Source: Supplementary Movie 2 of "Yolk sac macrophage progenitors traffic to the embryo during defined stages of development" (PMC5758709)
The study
The authors use intravital microscopy and genetic fate mapping in mouse embryos to ask where early macrophage progenitors of the yolk sac are, how they behave, and by what route and when they might reach the embryo.

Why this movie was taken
It is part of the basic description of CX3CR1+ cells in the living yolk sac at embryonic day 10.5. According to the text, these experiments used Cx3cr1-GFP/+ knock-in embryos, with no further treatment mentioned. GFP (green) marks cells expressing the receptor CX3CR1, which the authors call pre-macrophages and macrophages. Vessels have no separate colour here; the authors recognised vessel borders by the natural contrast in the GFP channel. Single panel, epifluorescence, tissue kept at 37 °C in PBS. A white arrowhead in the first frame points to one cell. The printed clock runs from 0 to 99 s. Scale bar 100 µm.

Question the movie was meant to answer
How do CX3CR1+ cells in the yolk sac, and the marked cell in particular, behave over time in relation to the vessels?

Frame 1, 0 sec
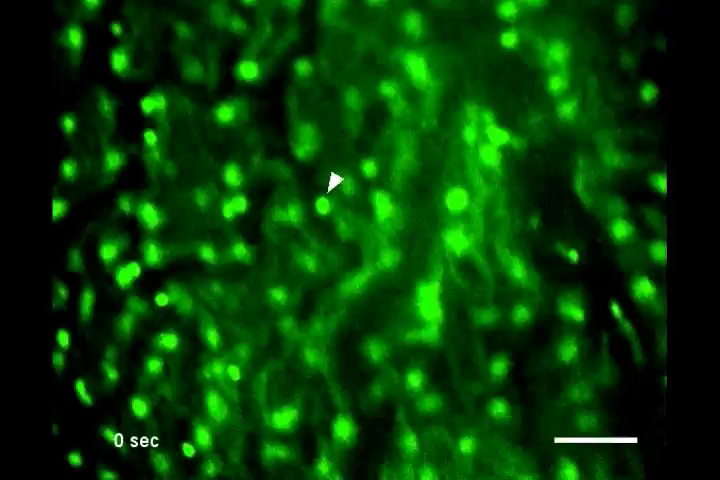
The E10.5 mouse yolk sac is a thin double membrane, with endoderm on one side, mesoderm on the other, and a network of blood vessels between them. From other work, its erythro-myeloid progenitors give rise to pre-macrophages that switch on Cx3cr1 as they commit to the macrophage lineage. By this age the heart drives blood through the yolk sac and, via the vitelline vessels, back to the embryo. A CX3CR1+ cell could therefore sit in the tissue, crawl along or across a vessel wall, or be carried off by flow. The movie tests which of these occurs within about a minute and a half, a window in which crawling would cover only micrometres to a few tens of micrometres, while free flow would sweep a cell away within seconds.

CX3CR1-GFP+ cells are already abundant, mostly as separate cells with a few tight groups. Many are rounded, and some are elongated or irregular, as expected of a mixed population of pre-macrophages and more mature macrophages. The marked cell is compact and round, without visible processes, which fits a poorly spread or unattached cell but does not prove it. Dim bands and darker lanes suggest vessel borders, but epifluorescence blends depths, so one still frame cannot show whether this cell lies inside a vessel, or whether blood is flowing.

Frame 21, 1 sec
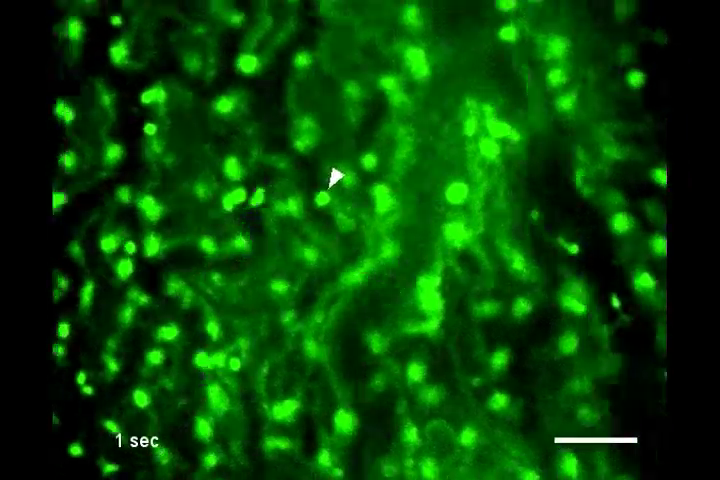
Blood flow is carrying some CX3CR1+ cells through the yolk sac vessels, while most of the population stays put. One bright cell travels along a dark lane beneath a row of stationary cells, then probably the same cell turns the bend and comes to lie level with the marked cell, having covered well over 100 µm in about a second. No crawling macrophage approaches that speed, so this lane must be a perfused vessel. The cell looks rod-shaped along its path and round later, probably because it smears during exposure when fast, though squeezing could add to it. Brief long streaks in other channels, including the large central vessel, fit still faster cells.

Another small cell separates from a neighbour, shifts roughly 30 µm, then stops, suggesting transient lodging or wall contact. The marked cell keeps its place relative to neighbours, the whole tissue shifting slightly together, so it is held in place or outside the flow.

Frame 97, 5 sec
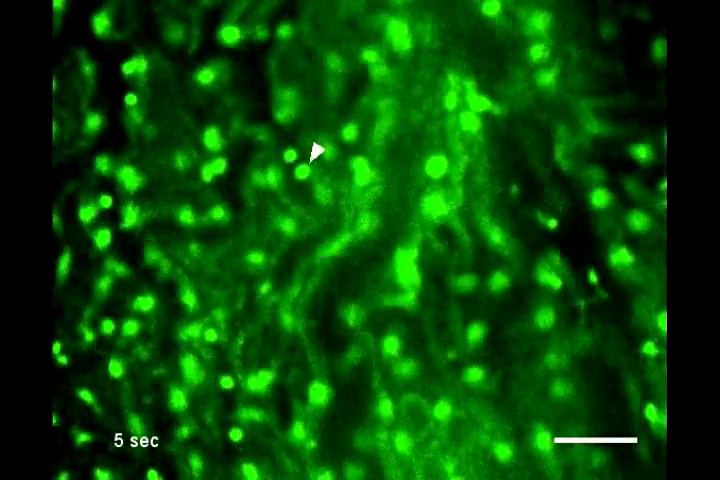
The same small vessel keeps delivering CX3CR1+ cells, and one has now slowed and come to rest beside the marked cell. The earlier traveller carries on past the marked cell and is no longer seen. Another then appears, bent around the turn into the lane, runs along beneath the stationary row, and, if it is one cell throughout, covers about 100 µm in each of the next two two-thirds-second steps. It then slows sharply and settles about 25 µm from the marked cell, regaining a round outline.

Because a cell riding the flow stops here, the marked cell may itself be lodged in a slow or narrow part of this vessel, rather than outside the flow. Wall adhesion, a narrowing or a lull in pulsatile flow could each explain the stop. Elsewhere, another small round cell hops about 25 µm and holds again, so arrest and release seem common. Most CX3CR1+ cells only shift with the tissue, and the marked cell does too.

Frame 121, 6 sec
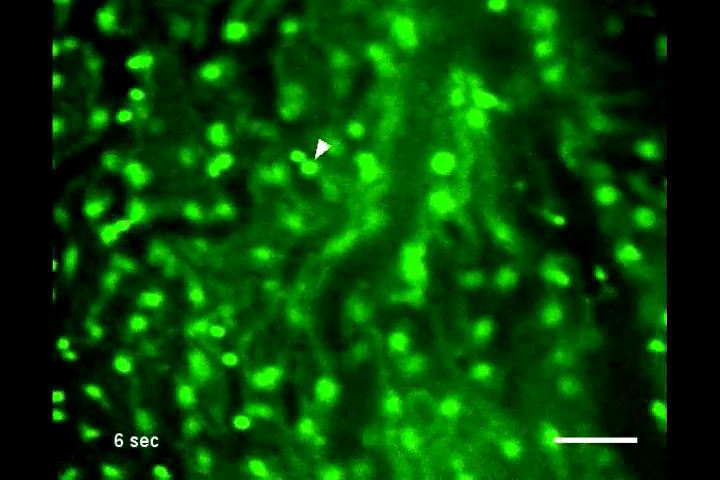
Blood flow is releasing resting CX3CR1+ cells in bursts, which fits surges of flow setting the stop-and-go seen earlier. Two small round cells that sat beside stationary neighbours on the vessel-rich side leave within the same fraction of a second, while brief streaks appear in the dark vessel across the tissue. One probably reappears about 100 µm further on and halts. The other starts slowly, darts ahead, nearly stalls, then surges to the mouth of the lane that delivered the earlier travellers. Near-simultaneous release points to a shared driver more than to independent loss of adhesion. The heartbeat is a natural candidate, but a single burst shows no rhythm and so cannot identify it.

At the lane mouth, the second cell looks stretched against a stationary cell and barely advances, so it may be squeezing past, though overlap could mimic this. Beside the marked cell, the recent arrival creeps several micrometres closer until they almost touch. The marked cell only moves with the tissue, so it remains held.

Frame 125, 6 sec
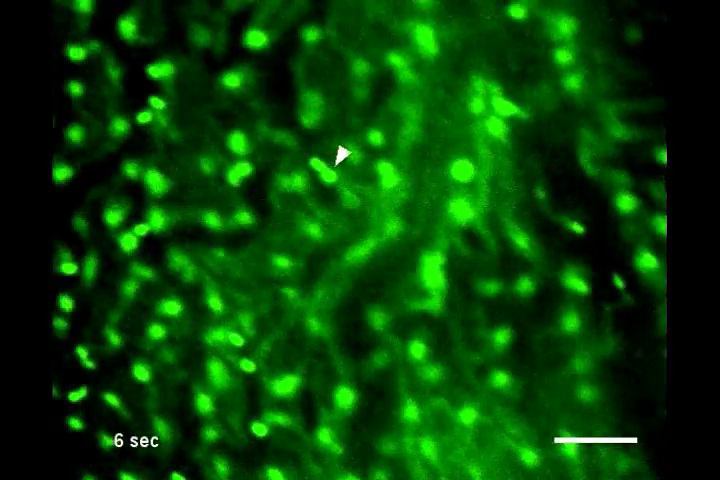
Most CX3CR1+ cells are held in place through this interval, and the cells that had been moving with flow are now almost stopped. The whole tissue shifts about 25 µm, but cells keep their spacing, so this is movement of the specimen rather than migration. Many small cells look elongated along the shift, probably from smear during exposure, which could also explain why the marked cell and its neighbour now look joined.

Measured against nearby cells, the marked cell and the recent arrival keep the same spacing, so both remain arrested and touching or nearly so. At the lane mouth, the cell that was stretched against a stationary neighbour has become compact again and moved only about 8 µm, to lie between two stationary cells. That fits a deformable cell slipping through a tight spot, though overlap could still mimic this. Another small round cell edges a similar distance toward its partner. Such small steps could come from weak flow between pulses; crawling is probably too slow.

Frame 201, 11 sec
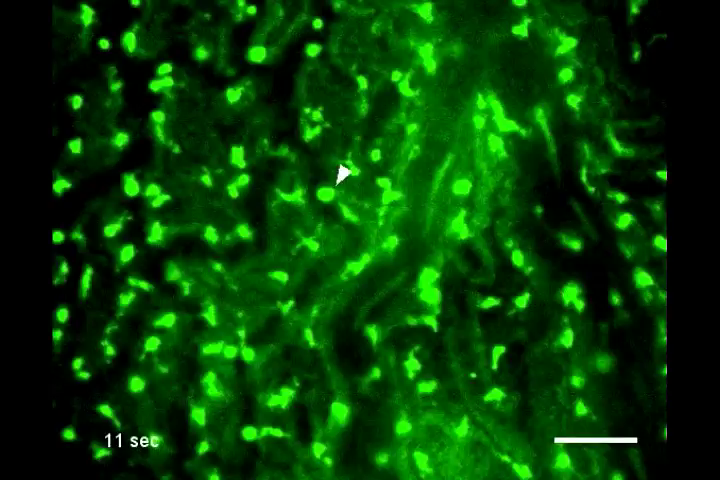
The yolk sac now shows two CX3CR1+ populations: process-bearing cells held in the tissue and compact round cells, some of which travel with flow. As the focus reaches another depth, many stationary cells that looked rounded prove angular or branched, so my first note overcounted round cells because of defocus. Processes and fixed positions fit spread tissue macrophages, though shape alone cannot establish maturity.

The cell at the lane mouth soon slips between its stationary neighbours and, within about a second and a half, heads off along a different branch. Probably one other round cell then approaches this junction in steps, covering about 70, 40 and 40 µm before slowing to about 10 µm. It too passes the mouth into that branch, so the junction offers alternative routes. Such stepping still fits pulsatile flow with brief wall contact.

The marked cell remains held while its neighbour draws closer, and the pair ends as one broad oval profile. No cell leaves the pair at any moment of this approach, so the oval probably contains both, pressed together or overlapping; fusion is not shown. Another round pair stays arrested throughout, so lodging can outlast several seconds.

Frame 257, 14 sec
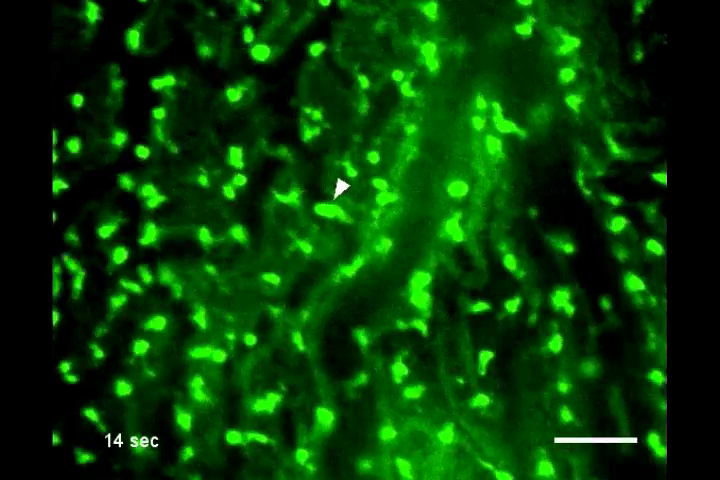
The marked CX3CR1+ cell is no longer held: it has begun to slide, apparently together with the recent arrival, so its earlier arrest was temporary. Measured against nearby branched cells, the broad oval formed by the two moves roughly 15 µm in about three seconds, gradually and mostly late in the interval, until it meets and overlaps a fixed elongated cell. That cell does not move, so the tapered end of the joint outline is mostly the fixed cell. Macrophage crawling is far slower, so blood flow is probably pushing the pair against strong resistance, such as a narrow vessel or wall adhesion. No cell leaves the oval during the slide.

The feeding route remains perfused. What is probably one round cell covers about 200 µm toward the lane mouth in uneven steps, almost stalling midway, then surging and looking elongated at the bend. Elsewhere, the arrested round pair separates: one member moves about 25 µm and holds again while its partner stays. Neighbouring cells thus release independently, so local adhesion or fit in the vessel matters alongside variation in flow.

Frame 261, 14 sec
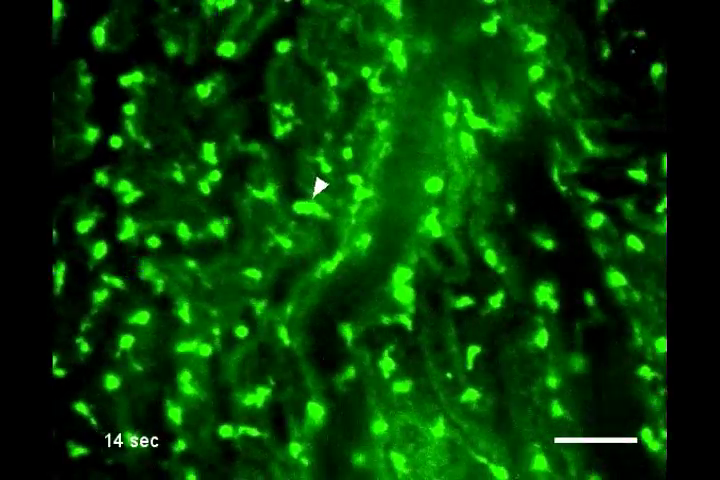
The marked CX3CR1+ cell has paused, or at least slowed below what can be resolved here, while flow still moves other cells within the same second. The membrane shifts about 10 to 40 µm, unevenly across the field, so it is rotating or deforming as a sheet. Relative to adjacent branched cells, the marked cell stays put and keeps its broad body and tapered end against the fixed elongated cell. Its neighbours remain sharply outlined, so smear does not explain that profile; compression against the fixed cell or simple overlap still could.

The feeding lane remains perfused: a round cell appears just beneath the stationary row. It is probably the cell last seen at the bend, advanced about 45 µm after allowing for tissue movement. Two other small round cells edge only 6 to 8 µm relative to their neighbours. Such different advances within one second fit differing local resistance or flow, with the marked cell among the most strongly held.

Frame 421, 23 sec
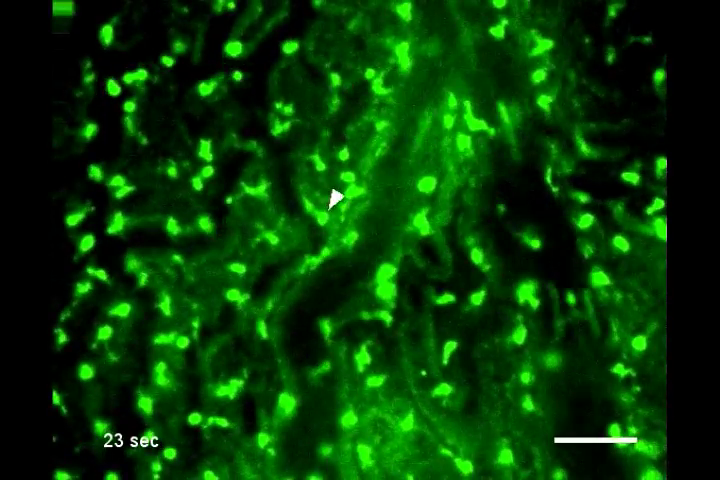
Blood flow has parted the touching pair, carrying one CX3CR1+ cell into the large central vessel while the other, which the authors keep marking, lodges again. The pair first slips a further 35 µm or so past its neighbours in under two seconds, over the fixed elongated cell and round to that cell's far end. At about 16.5 s two round bodies come apart. One stays. The other reaches the central vessel's edge, about 50 µm from the lodging site, within half a second, pauses a few tenths of a second beside fixed cells, then leaves as a smear along the vessel. The pair had therefore not fused, and this small branch drains into the central vessel with both cells in its lumen. Which of the two stayed cannot be told, because their profiles overlapped.

The remaining cell keeps its place at the tip of the elongated cell for about six seconds. Arrest is shared but local. The round cell beneath the stationary row has gone, and another travels about 30 µm within three seconds, then stays pressed against a stationary irregular cell. Meanwhile parallel streaks in the large vessels show fast transit continuing, so failing circulation does not explain the stop; a narrow passage, slow side-branch flow or adhesion could.

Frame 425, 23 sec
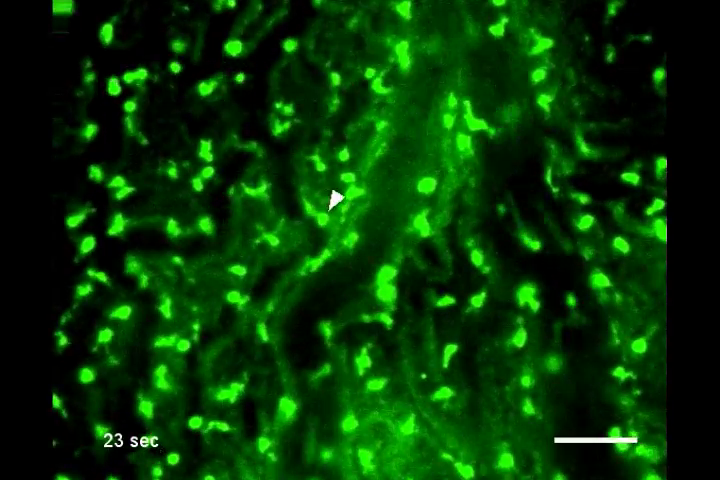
The marked CX3CR1+ cell is still arrested, keeping its place against the adjacent branched cells and the fixed elongated cell at whose end it sits, while fast flow continues close by. In the large vessels, several streaks in the previous frame have vanished and faint new ones lie elsewhere along the dark vessel. That turnover within a fraction of a second fits fluorescent cells in transit, smeared during exposure. One new streak ends at a fixed cell and gives it a tail, more likely a passing cell overlapping it than a process growing out.

Flow through the smaller branches is moving some cells only a little. One small round cell slips roughly 10 to 15 µm away from a dim stationary neighbour, and another edges about 5 µm, hardly more than the slight, uneven shift of the membrane. The first step is too quick for crawling, so weak flow or partial lodging probably sets its pace. Nothing here distinguishes adhesion from a narrow passage in holding the marked cell.

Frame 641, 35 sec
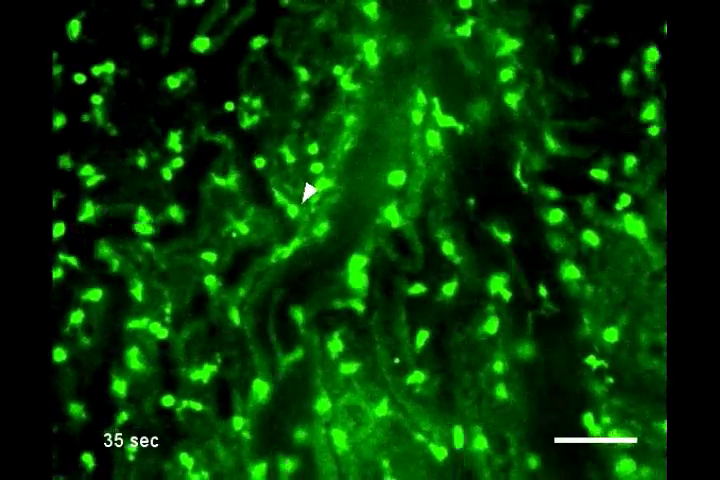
A slow-flow branch is now carrying one CX3CR1+ cell past others that stay lodged. A small round cell draws up to the arrested round cell beside an elongated one, overlaps it within a couple of seconds, then separates beyond it. After allowing for tissue shift, it covers about 100 µm over ten seconds, in fairly even advances of roughly 15 to 25 µm every two seconds. It ends against the second long-arrested round cell. About 10 µm/s is still far above macrophage crawling, so weak perfusion probably drives it. Because it passes the first lodged cell, that cell probably does not plug its vessel, favouring wall adhesion or a side pocket, unless the two lie at different depths.

The marked cell holds its place against its branched neighbours throughout, so this arrest has lasted much longer than its slides. Streaks in the large vessels and new cells along the feeding lane show circulation continues around it. Another round cell probably drifts about 50 µm, then lodges near a stationary cluster.

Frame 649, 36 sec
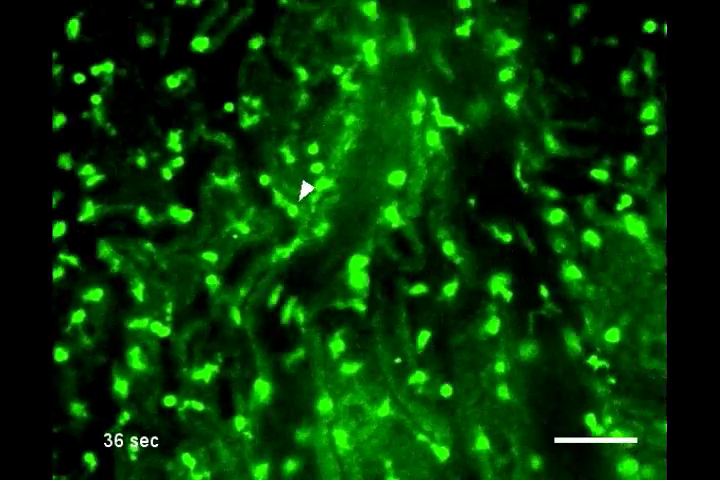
Flow probably slows briefly in several vessels at once, as a pulse would produce. Long streaks, some about 100 µm, appear together in the central vessel, the dark channel feeding it and a vessel across the tissue. Within the same second they give way to short rods, with three in that channel. A shared slowing fits a heartbeat cycle, but different cells are being compared and one such change does not establish a rhythm.

In smaller branches, one cell rounds up as it covers nearly 60 µm, so its earlier rod shape was probably motion smear. Another leaves a stationary cell, travels about 40 µm to the next, then shifts from one side of it to the other, suggesting brief contact or deflection, unless they merely overlap.

The marked cell stays arrested at one end of the fixed elongated cell. A small round cell advances about 20 µm toward that elongated cell's other end, along the branch that leads to the marked cell, so the branch is still slowly perfused.

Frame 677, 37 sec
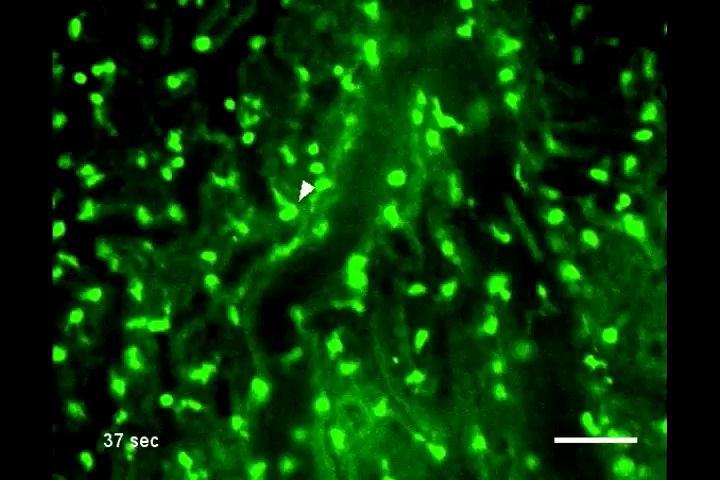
A perfused branch has now delivered another CX3CR1+ cell to the marked cell, which supports the view that the fixed elongated cell lies along the wall of a slow vessel. The small round cell near that cell's upstream end travels along it in fairly steady small advances, about 45 µm in roughly a second and a half, too fast for crawling. It ends against the marked cell, which held its position until they merged into one broad oval. Contact or overlap explains this better than fusion, and the pair can no longer be told apart. Flow along the approach, with the marked cell fixed at its end, fits arrest inside or at the edge of a vessel, by adhesion or a narrowing.

In a separate branch, probably one round cell covers over 250 µm. It starts fast and elongated, rounds up and slows beside a stationary cell, then accelerates again. This ties its shape to speed smear, but the slowing may reflect local contact or a bend as well as the heartbeat, since long streaks continue in a neighbouring vessel.

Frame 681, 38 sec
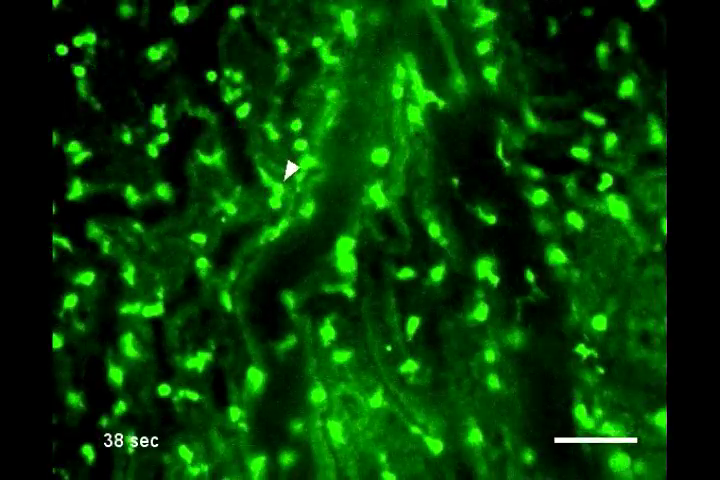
Flow is probably separating the two CX3CR1+ cells that had met at the end of the slow vessel, and only by a small slip. After allowing for tissue shift, the broad oval becomes a longer, two-lobed profile. One lobe stays close to where the marked cell was held, at the tip of the fixed elongated cell, while the other lies about 15 µm farther downstream. That supports two cells in contact or overlapping rather than fused. Either the newcomer has squeezed past, leaving the marked cell attached, or the marked cell has been nudged ahead; which one moved cannot be resolved.

Perfusion continues at different rates nearby. In the branches across the tissue, one long streak and an elongated cell disappear while another streak, about 80 µm long, appears. Two cells in smaller branches probably shift about 15 and 35 µm relative to their neighbours. Branched cells keep their relative positions, so the larger common shift is sheet movement.

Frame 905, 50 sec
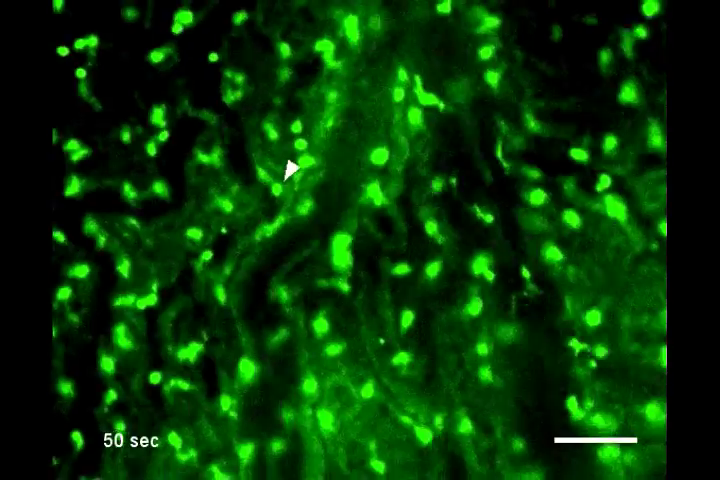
Flow has carried off one of the two CX3CR1+ cells at the end of the slow vessel, by the outlet that an earlier companion took. Within about half a second the downstream lobe pulls free and reaches the central vessel's edge. It passes along the fixed cells there and, by about 39 s, is gone into the faster stream. The cell left behind is compact and round and lies within about 3 µm of where the marked cell sat before the encounter, then keeps its place for some eleven seconds. The simplest reading is that the newcomer slipped past a marked cell that stayed put, although an exchange of places during the overlap cannot be excluded. Either way the two did not fuse. This spot can hold one cell while letting another by, as a sticky wall would, or a partial narrowing that still leaves room.

Elsewhere, one small round cell moves about 25 µm in four seconds, then holds for eight. Another edges about 13 µm from a dim neighbour before stopping. Meanwhile large vessels carry cells seen as very long streaks at one moment and a short rod at another, so arrest remains local while circulation continues.

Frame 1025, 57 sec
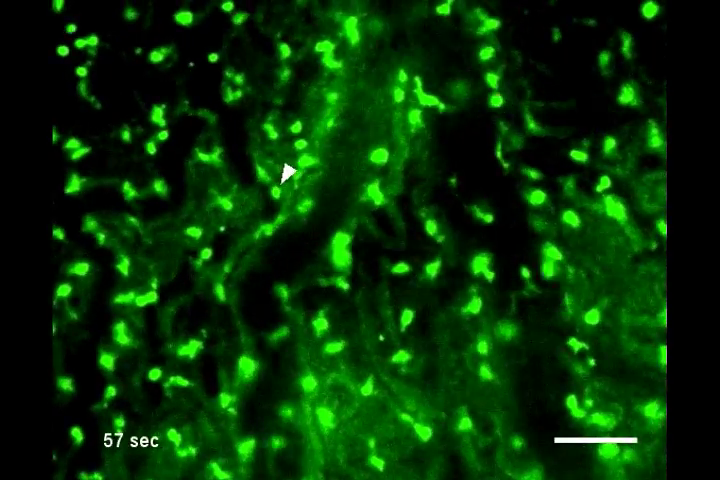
The cell at the marked position stays arrested while flow clears or delivers CX3CR1+ cells elsewhere, so this site is holding it through many presumed heartbeats. Allowing for tissue shift, it advances at most about 5 µm against its neighbours in seven seconds, close to what sheet deformation could produce, and stays compact without visible processes. That fits a lodged or weakly attached cell rather than one spreading on the wall.

Contact is brief in other branches. A round cell next to a fixed branched cell is gone within about a second, another appears and vanishes equally fast, and a round cell newly lies below the stationary row along the far vessel. There, a fixed cell ends with a second lobe, probably a passing cell overlapping it. A spindly branched cell beside the dark channel keeps its body and long thin processes throughout, the behaviour expected of a tissue-anchored macrophage, though its depth relative to the vessel is unknown.

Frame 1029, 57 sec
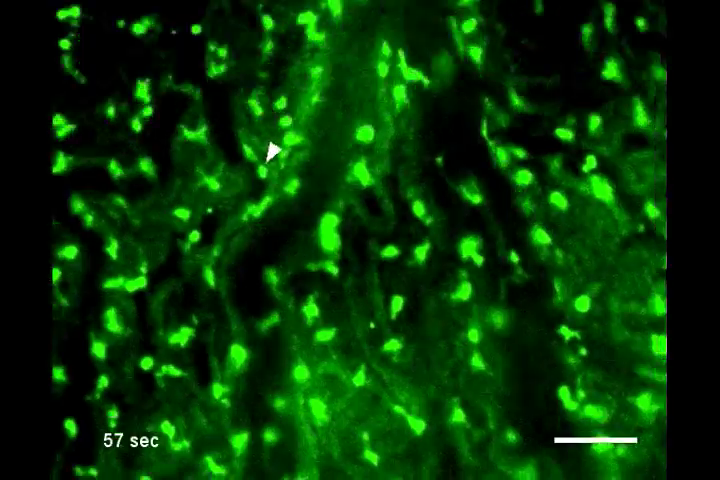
Flow confirms here that some apparent attachments in the yolk sac are brief passages. The second lobe on the fixed cell along the far vessel disappears, leaving a single compact profile, which supports the earlier reading of a passing CX3CR1+ cell overlapping it. The round cell below the stationary row draws up against the row's lowest cell, then is gone from its place; a new smeared profile beside the row may be it passing by. An elongated CX3CR1+ cell also newly appears just beyond the spindly branched cell. These exchanges within a fraction of a second require flow rather than crawling.

The marked cell shows no resolvable slip: it keeps its spacing from its branched neighbours while the sheet deforms, shifting about 30 µm around it but only about 10 µm at the far end. Local retention therefore survives both nearby flow and tissue strain. The authors' pointer still accompanies this cell, so they evidently treat it as the original, although the earlier merging leaves its identity uncertain.

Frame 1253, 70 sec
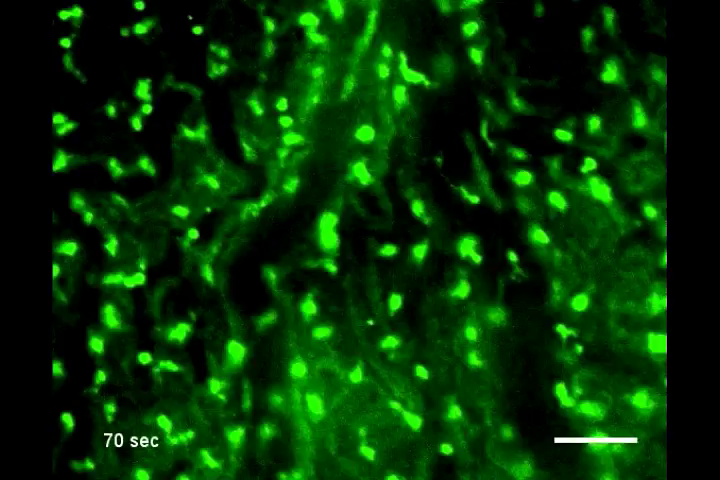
The marked CX3CR1+ cell has been released back into the circulation, so its long arrest was reversible lodging inside the vasculature rather than tissue residence. It slips slowly at first, about 2, 6 and then 18 µm over successive two-second steps, elongating slightly. By 65 s it has reached the edge of the large central vessel, about 45 µm from its site, by the outlet two other cells used earlier. Flow then sweeps it along that vessel. With the authors' pointer following, it covers about 250 µm in 1.5 s, gathering speed from roughly 100 to well over 200 µm/s and smearing into a streak, until both leave the field at about 66.5 s.

The gathering speed fits a cell freed from a narrowing or sticky wall where a small branch joins a larger, faster vessel. Weakening adhesion and stronger local flow remain indistinguishable.

Streaks of varying length keep crossing the dark channel, as expected of pulsatile flow, while branched cells and a round cell beside an elongated one stay put. Retention therefore continues cell by cell.

